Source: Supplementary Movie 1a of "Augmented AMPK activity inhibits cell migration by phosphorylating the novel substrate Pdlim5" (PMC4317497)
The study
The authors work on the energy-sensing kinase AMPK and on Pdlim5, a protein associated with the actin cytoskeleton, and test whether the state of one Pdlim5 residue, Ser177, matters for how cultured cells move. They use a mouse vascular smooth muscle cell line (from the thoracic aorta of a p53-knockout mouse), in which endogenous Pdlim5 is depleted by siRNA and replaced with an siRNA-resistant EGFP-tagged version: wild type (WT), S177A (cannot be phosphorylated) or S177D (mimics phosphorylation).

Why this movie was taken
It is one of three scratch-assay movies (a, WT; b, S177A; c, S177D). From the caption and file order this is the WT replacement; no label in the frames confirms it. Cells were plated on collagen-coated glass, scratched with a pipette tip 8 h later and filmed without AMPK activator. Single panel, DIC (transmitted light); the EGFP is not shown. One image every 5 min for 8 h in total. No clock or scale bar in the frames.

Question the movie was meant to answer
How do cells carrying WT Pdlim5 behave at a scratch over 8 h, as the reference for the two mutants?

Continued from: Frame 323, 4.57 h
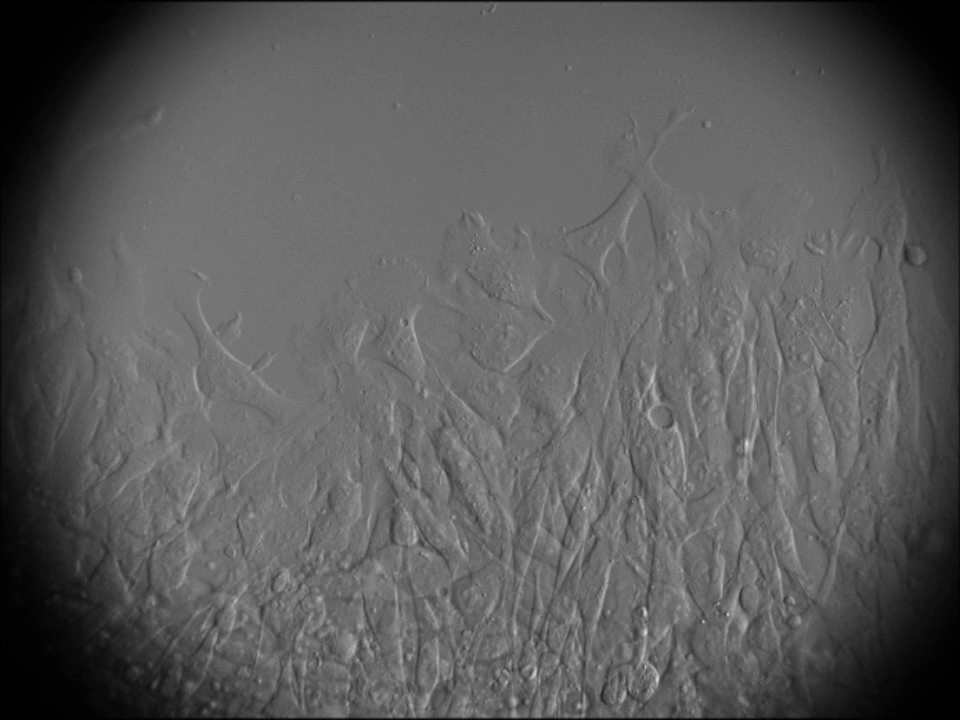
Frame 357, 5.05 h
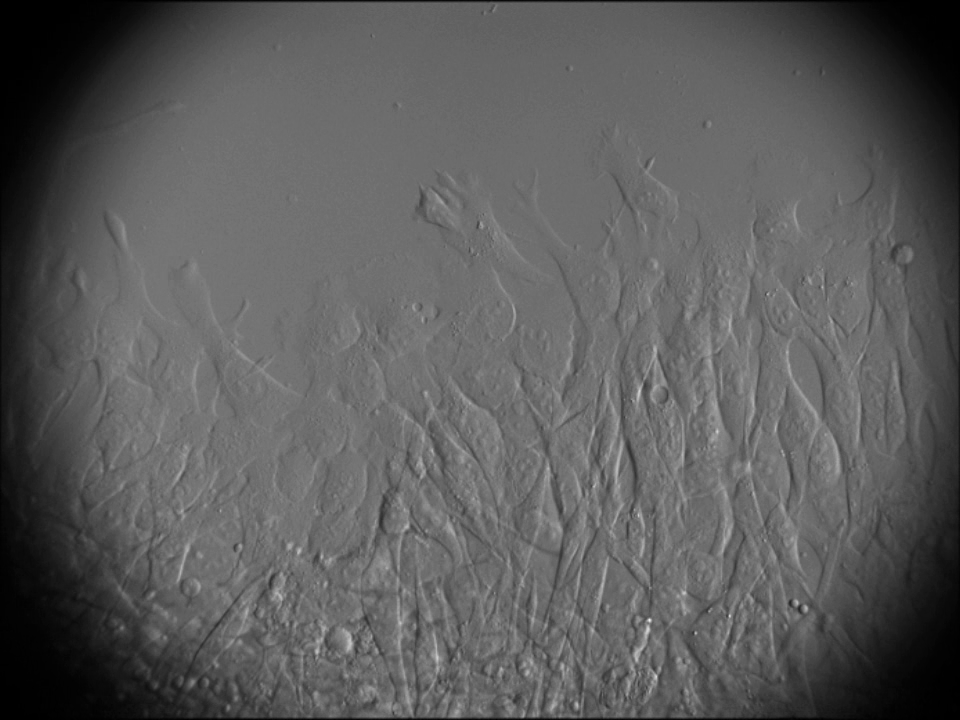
The wild-type front is changing leaders as the old leader's forward extension fails and its neighbours take over. The strand joining the leader's body to its long arm is lost by about 4.81 h, and the arm shortens sharply to a stub by 4.96 h, probably because its tip adhesions gave way under actomyosin tension. A follower's ragged lamella and nucleus-containing body now occupy that ground. Beside it, a slender, fork-tipped process grows gapward. It may be the old leader repolarising, but overlap makes its identity uncertain.

The granular cell folds its ruffled front into a compact, lobed head by about 4.72 h, yet elongates and gains ground, so ruffling here accompanies advance. On the bay's opposite flank, the curved spike becomes a broader, blunt process while a neighbour's extension lengthens.

Behind the front on the old leader's side, a lens-shaped gap opens between spindle cells around 4.81 h, suggesting that neighbours are pulling apart as they elongate. No new division is clear.

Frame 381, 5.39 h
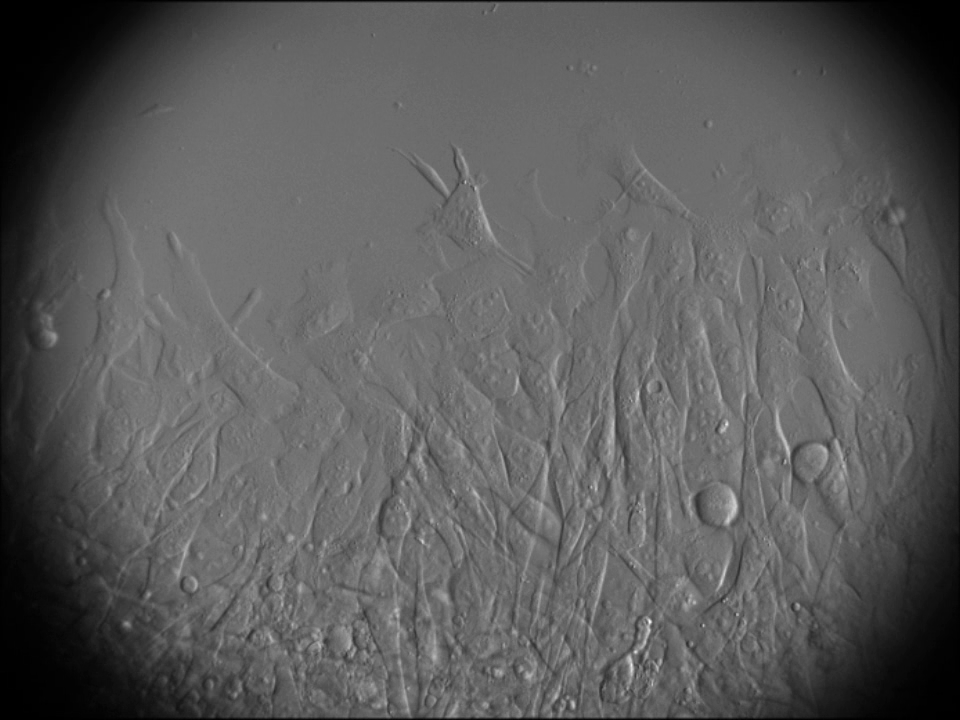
Two wild-type cells behind the front, on the old leader's side, release their spread shape and are probably entering mitosis. One thickens into an oval by 5.16 h and is a smooth sphere by 5.39 h. The other, a spindle-shaped cell beside the lens-shaped gap, shortens between 5.28 and 5.33 h, then rounds further. Adhesion disassembly and rising cortical tension would explain both, but neither has furrowed.

At the margin, the granular cell trades its ruffled head for two narrow prongs from about 5.22 h. They lengthen gapward while the body gathers into a compact triangle and the rear thins to a tail, so actin assembly is now focused at separate tips. Cells behind it spread and erase much of the earlier concave edge. The slender fork-tipped process gives way to a thin, concave-edged lamella.

Farther along the old leader's side, margin cells separate by 5.22 h and leave a persistent opening, probably because traction broke their contacts. The bay floor barely advances.

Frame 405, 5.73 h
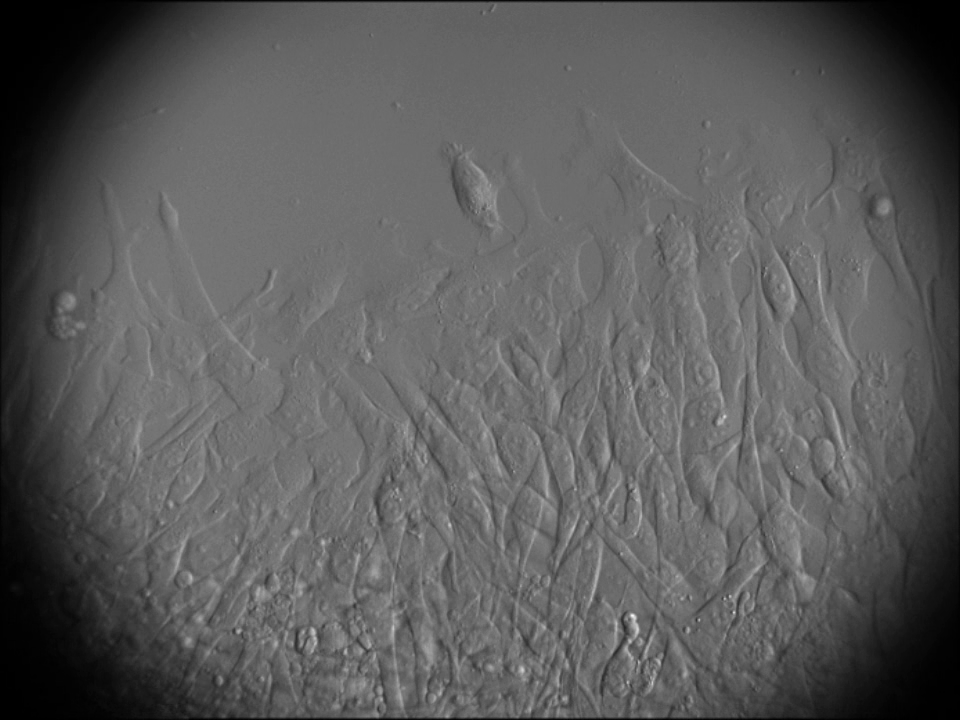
Both rounded wild-type cells behind the front complete mitosis, confirming the earlier suspicion. Each stays round through 5.50 h and is two bodies by 5.56 h. By 5.73 h the larger cell's daughters have flattened almost into the surrounding sheet, and the other pair is tapering, so adhesion returns quickly, probably as cortical tension falls. The lens-shaped gap beside them is no longer distinct. A third pair of round bodies appears deeper at 5.67 h and elongates by 5.73 h. It is probably another division, although its rounding was not seen.

At the margin, the granular cell's tail detaches by 5.50 h and its two prongs collapse. It becomes a compact, ruffle-tipped spindle, nearly separated from the sheet. The body moves gapward but the tip gains nothing, so rear release and contraction explain most of this movement.

On the bay's opposite flank, the blunt process lengthens clearly. On the old leader's side, the concave-edged lamella also reaches farther, so protrusion continues elsewhere.

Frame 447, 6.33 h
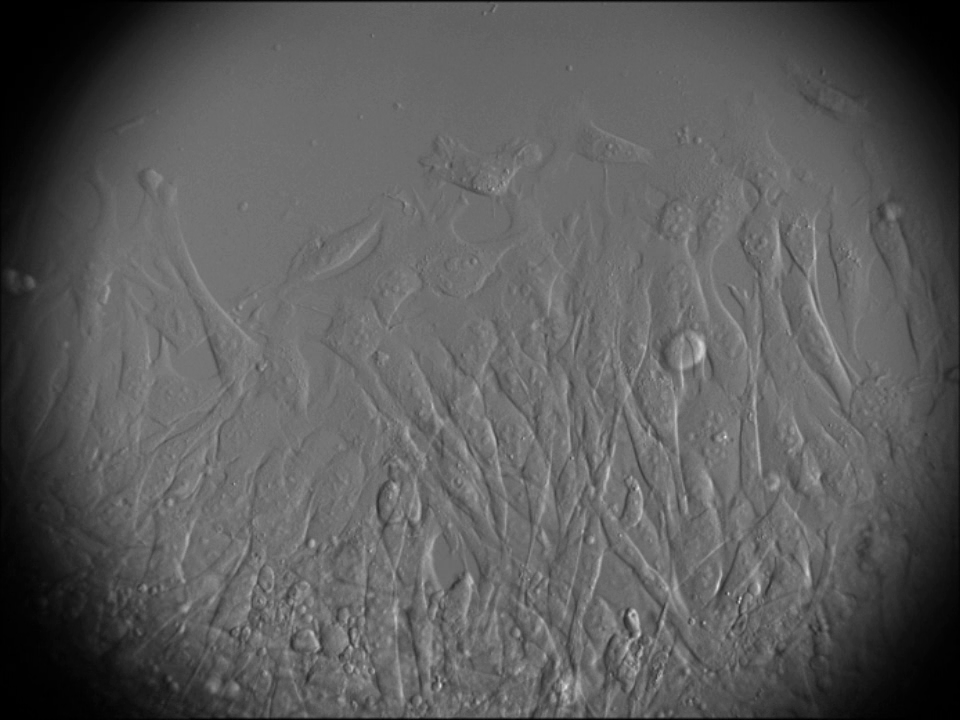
The wild-type front is turning detached or loosened cells into separate migrants while followers spread behind them. The granular cell respreads a wide, ruffled front from 5.83 h, pulls in its tail by about 6.13 h, and becomes a crescent with ruffles at both ends. Its body edges gapward but its tip gains nothing, so renewed actin assembly is probably divided between opposing lobes. Behind it, a spread follower forms a new taut rim, and an elongated cell moves out along the bay margin as the bay floor also gains ground.

On the old leader's side, the concave-edged cell contracts into a compact spindle farther out, leaving a fine tether. Beyond it, a ruffled margin cell draws away from the cell behind it after 5.90 h, is free in the gap by 6.07 h, and narrows into an outlying spindle by 6.33 h, so rear release has turned it into a lone migrant.

Behind the front, a spindle cell's forward end comes free by 6.03 h and an arched opening appears, suggesting tension broke a contact. Beside it, a spread cell thickens, then becomes spherical by 6.33 h, leaving retraction fibres; mitosis is likely. A line crossing it may be the chromosome plate, but no furrow is clear.

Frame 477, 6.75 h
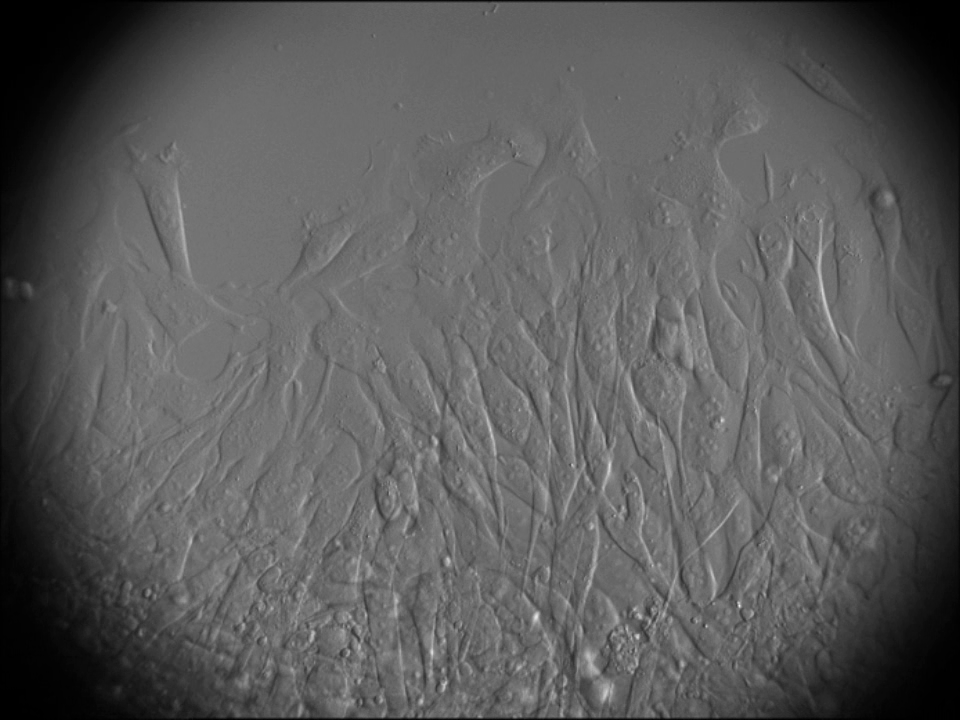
A wild-type cell behind the front completes mitosis while margin cells convert contraction into renewed spreading. The sphere noted earlier keeps its crossing line through 6.47 h, then elongates at right angles to it and shows two bodies by 6.54–6.61 h. This supports a chromosome plate and settles the ambiguity. By 6.75 h, the daughters taper and begin to flatten. A deeper leaf-shaped cell retracts, is a small ball by 6.40 h, turns irregular and dwindles without a furrow; it may be dying or slipping beneath its neighbours. Deeper still, an oval granular body breaks up into a cluster of vesicles from about 6.65 h, probably a dying cell.

On the bay's far flank, the long blunt process lets go at its base between 6.54 and 6.68 h. It shortens into a thick wedge while its tip, now ruffled, gains modestly, so rear release by actomyosin dominates. The granular cell spreads and its follower closes the space behind it, with little forward gain.

On the old leader's side, the compact spindle opens into a pointed fan and a neighbour pushes its body gapward, leaving a concave edge. Branched-actin protrusion has probably resumed there, while the bay floor follows by a smaller step.

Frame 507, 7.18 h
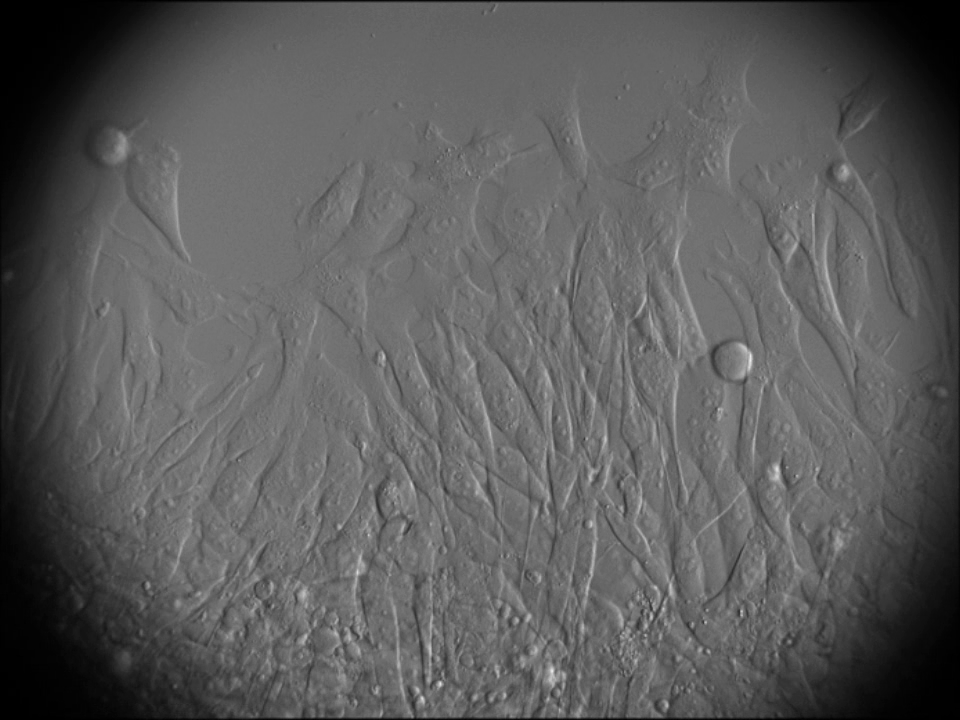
The wild-type front on the old leader's side pulls loose from the cells behind it and surges into the gap, while a cell behind it detaches. That cell still has a tapered body with a blunt rear at 7.04 h, is a slightly angular ball by 7.11 h and a smooth sphere by 7.18 h. The opening beside it simultaneously extends deeper into the sheet. Mitotic rounding is likely, but recoil after a lost contact is possible and no furrow shows. Ahead, two nucleus-containing bodies move gapward behind a pointed lamella, consistent with traction plus rear release. The neighbouring fan contracts into a narrow spindle with little gain.

An outlying spindle cell collapses into an oval by 6.96 h, then extends pointed processes by 7.18 h, so this was temporary contraction rather than division.

The recent daughters flatten by about 7.11 h. Beside the bay, elongated cells broaden and edge gapward; opposite, the wedge widens further. Beside the wedge, a compact body gathers at one end of a thin process at 7.11 h and is a sphere by 7.18 h with a short fibre still attached, so it is an anchored cell rounding up, probably for mitosis, rather than a drifting one.

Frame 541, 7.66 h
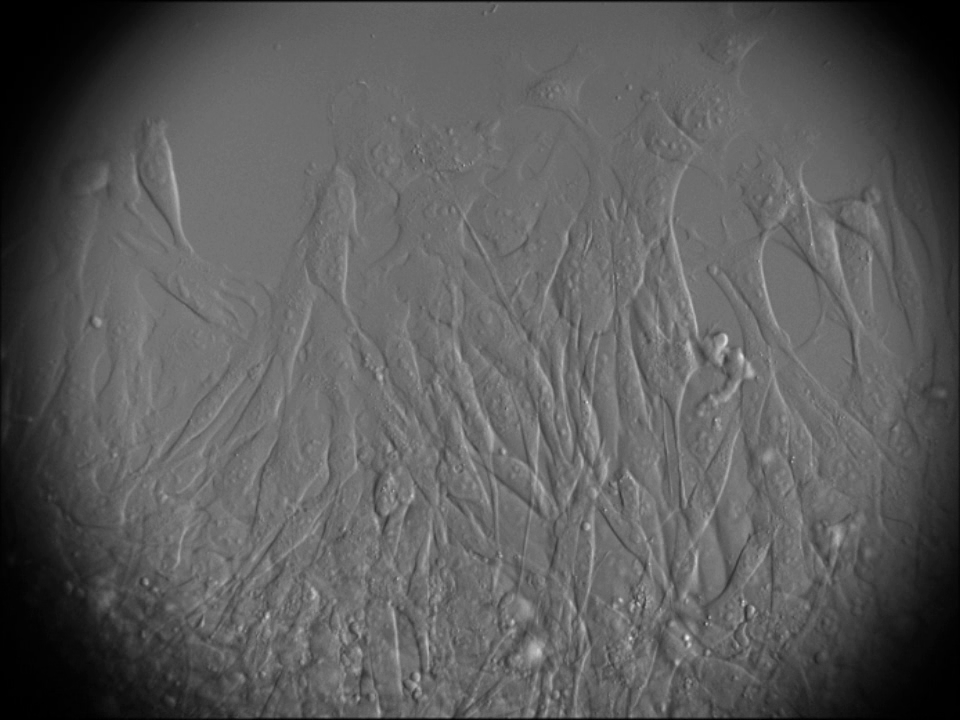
Two wild-type cells complete mitosis, while margin cells advance by releasing their rears and then respreading. The sphere beside the opening stays round through 7.42 h, roughens and begins to pinch at 7.50 h, and is two elongated, knobbly bodies by 7.57 h, so it was a mitotic cell rather than one merely recoiling. Its daughters remain lobed at 7.66 h, consistent with cortical tension that has not yet relaxed. The sphere beside the wedge also elongates and divides from 7.42 h, then flattens, so mitosis occurs at the margin as well as behind it.

At the front, the narrow spindle loses its rear hold between 7.42 and 7.50 h, jumps gapward as a compact oval, and reopens into a pointed fan. Actomyosin recoil probably carries the body forward before branched-actin assembly resumes. Nearby, the foremost cell separates from its nucleated follower. On the bay flank, neighbouring cells narrow into a tapered body, and a broad, thin lamella later spreads ahead of it. The bay floor barely moves.

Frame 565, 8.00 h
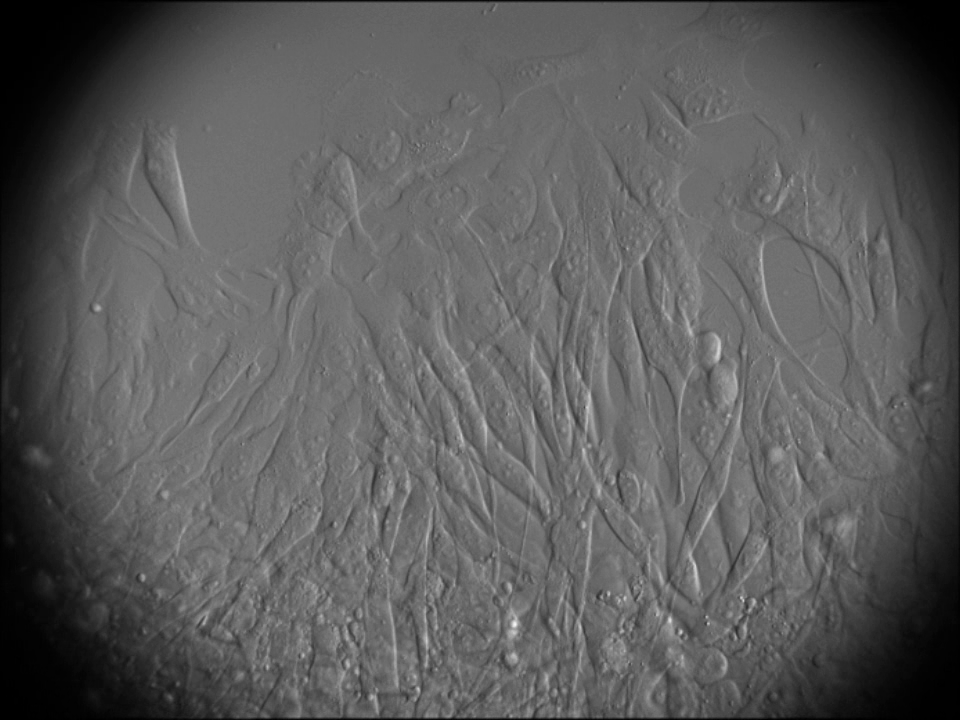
The wild-type margin ends the recording with its gap still open beside the bay, while cells on the old leader's side have advanced to the edge of the view and are spreading after their latest release and recoil. The pointed fan on the old leader's side broadens by 7.83 h into a thin sheet lying largely along the front, so renewed actin assembly gains more width than forward distance. Followers fill in behind it. Nearby, a long taut edge beside the opening disappears between 7.77 and 7.83 h, probably as actomyosin tension outlasts its adhesions, and cells then narrow that side. The deeper oval opening persists.

On the bay flank, the tapered body shortens by 7.83 h, then spreads a ruffled fan by 8.00 h. The bay floor again barely moves.

The knobbly daughters smooth by 7.77 h; by 8.00 h one is flattening while its sister stays round, so readhesion is again asynchronous.

Over 8 h, this reference advanced through repeated, uncoordinated protrusion, rear release and respreading, with divisions mostly behind the front; the Ser177 effect requires comparison with the mutants.

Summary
In cells like these vascular smooth muscle cells, actin-driven protrusion, integrin grip on collagen and actomyosin contraction combine to move a sheet into a scratch. Here each margin cell ran this cycle on its own schedule. A leader reached out from 0.43 h, split its protrusion by 3.97 h, and lost its long arm by about 4.8–5.0 h as followers overtook it. Other cells collapsed and respread after release, including the granular cell (3.05 h, 5.50 h) and the spindle (7.50 h), and one margin cell pulled free to migrate alone (6.07 h). Divisions recurred, mostly behind the front, at about 0.8, 1.3, 1.4, 1.7–1.8, 3.3, 3.7, 3.9, 5.6, 6.5 and 7.4–7.6 h. Daughters respread after times ranging from under half an hour to more than an hour.

The net result was substantial invasion of the gap: of the clear area visible at the start, a little under half remained at 3.97 h and about a tenth at 8.00 h. The bay floor moved in bursts, mainly from about 1.3 to 2.5 h, as thin lamellae covered it, and again from about 5.7 to 6.7 h, with near-pauses between and after. Stationary particles rule out stage drift as the cause. Openings also appeared behind the front.

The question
The movie answers this partly. It shows clearly that these cells migrate persistently as a loose sheet: they extend broad lamellae and slender processes, retract their rears, change leaders and keep dividing. The 0.00, 3.97 and 8.00 h frames show the advance of the whole margin; 2.21 and 3.97 h show the leader's polarity, and 6.33 h shows separate migrants with broad ruffled fronts. The gap remains open, and the opposite edge is never seen, so closure cannot be scored. Without a scale bar, speed has no absolute units. The wild-type identity is inferred and EGFP-Pdlim5 is not shown.

In the companion movies, taken by caption as S177A and S177D, about 8% and 42% of the initially clear area remained at the end, against about 10% here. This fits slower invasion with the phosphomimic and little difference without phosphorylation, but it is one field each, with different starting gaps. Later work describes Ser177 phosphorylation as restraining smooth muscle migration by suppressing Rac1–Arp2/3 (PMC8342753); nothing in this movie reports those molecules.

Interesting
First, cells behind the front look longer and more gap-aligned by 6.33–8.00 h. Traction from the margin could be stretching and orienting them; crowding is an alternative. I am only moderately confident: the contrast method favours edges running toward the gap, and image alignment was already high at the start and rose little. Traction-force microscopy and myosin inhibition, with a membrane label to measure shape, would test it.

Second, openings form behind or within the front (5.22 h, 6.03 h; large at 8.00 h). Cell-cell adhesion may be too weak to withstand traction in this line. The openings are clear, but weak adhesion is a guess. Cadherin imaging, with laser cutting of their taut borders, would help.

Third, about a dozen divisions are convincing, and sister cells often respread asynchronously (2.21 h, 3.97 h, 8.00 h). One dividing cell was about 1.5 times as wide as another (0.9–1.3 h), perhaps polyploid. Proliferation might help expand the sheet, and the p53-null background might favour it; both are uncertain. Blocking the cell cycle would separate division from migration, and imaging focal adhesions in sister pairs would test whether they inherit different adhesion.

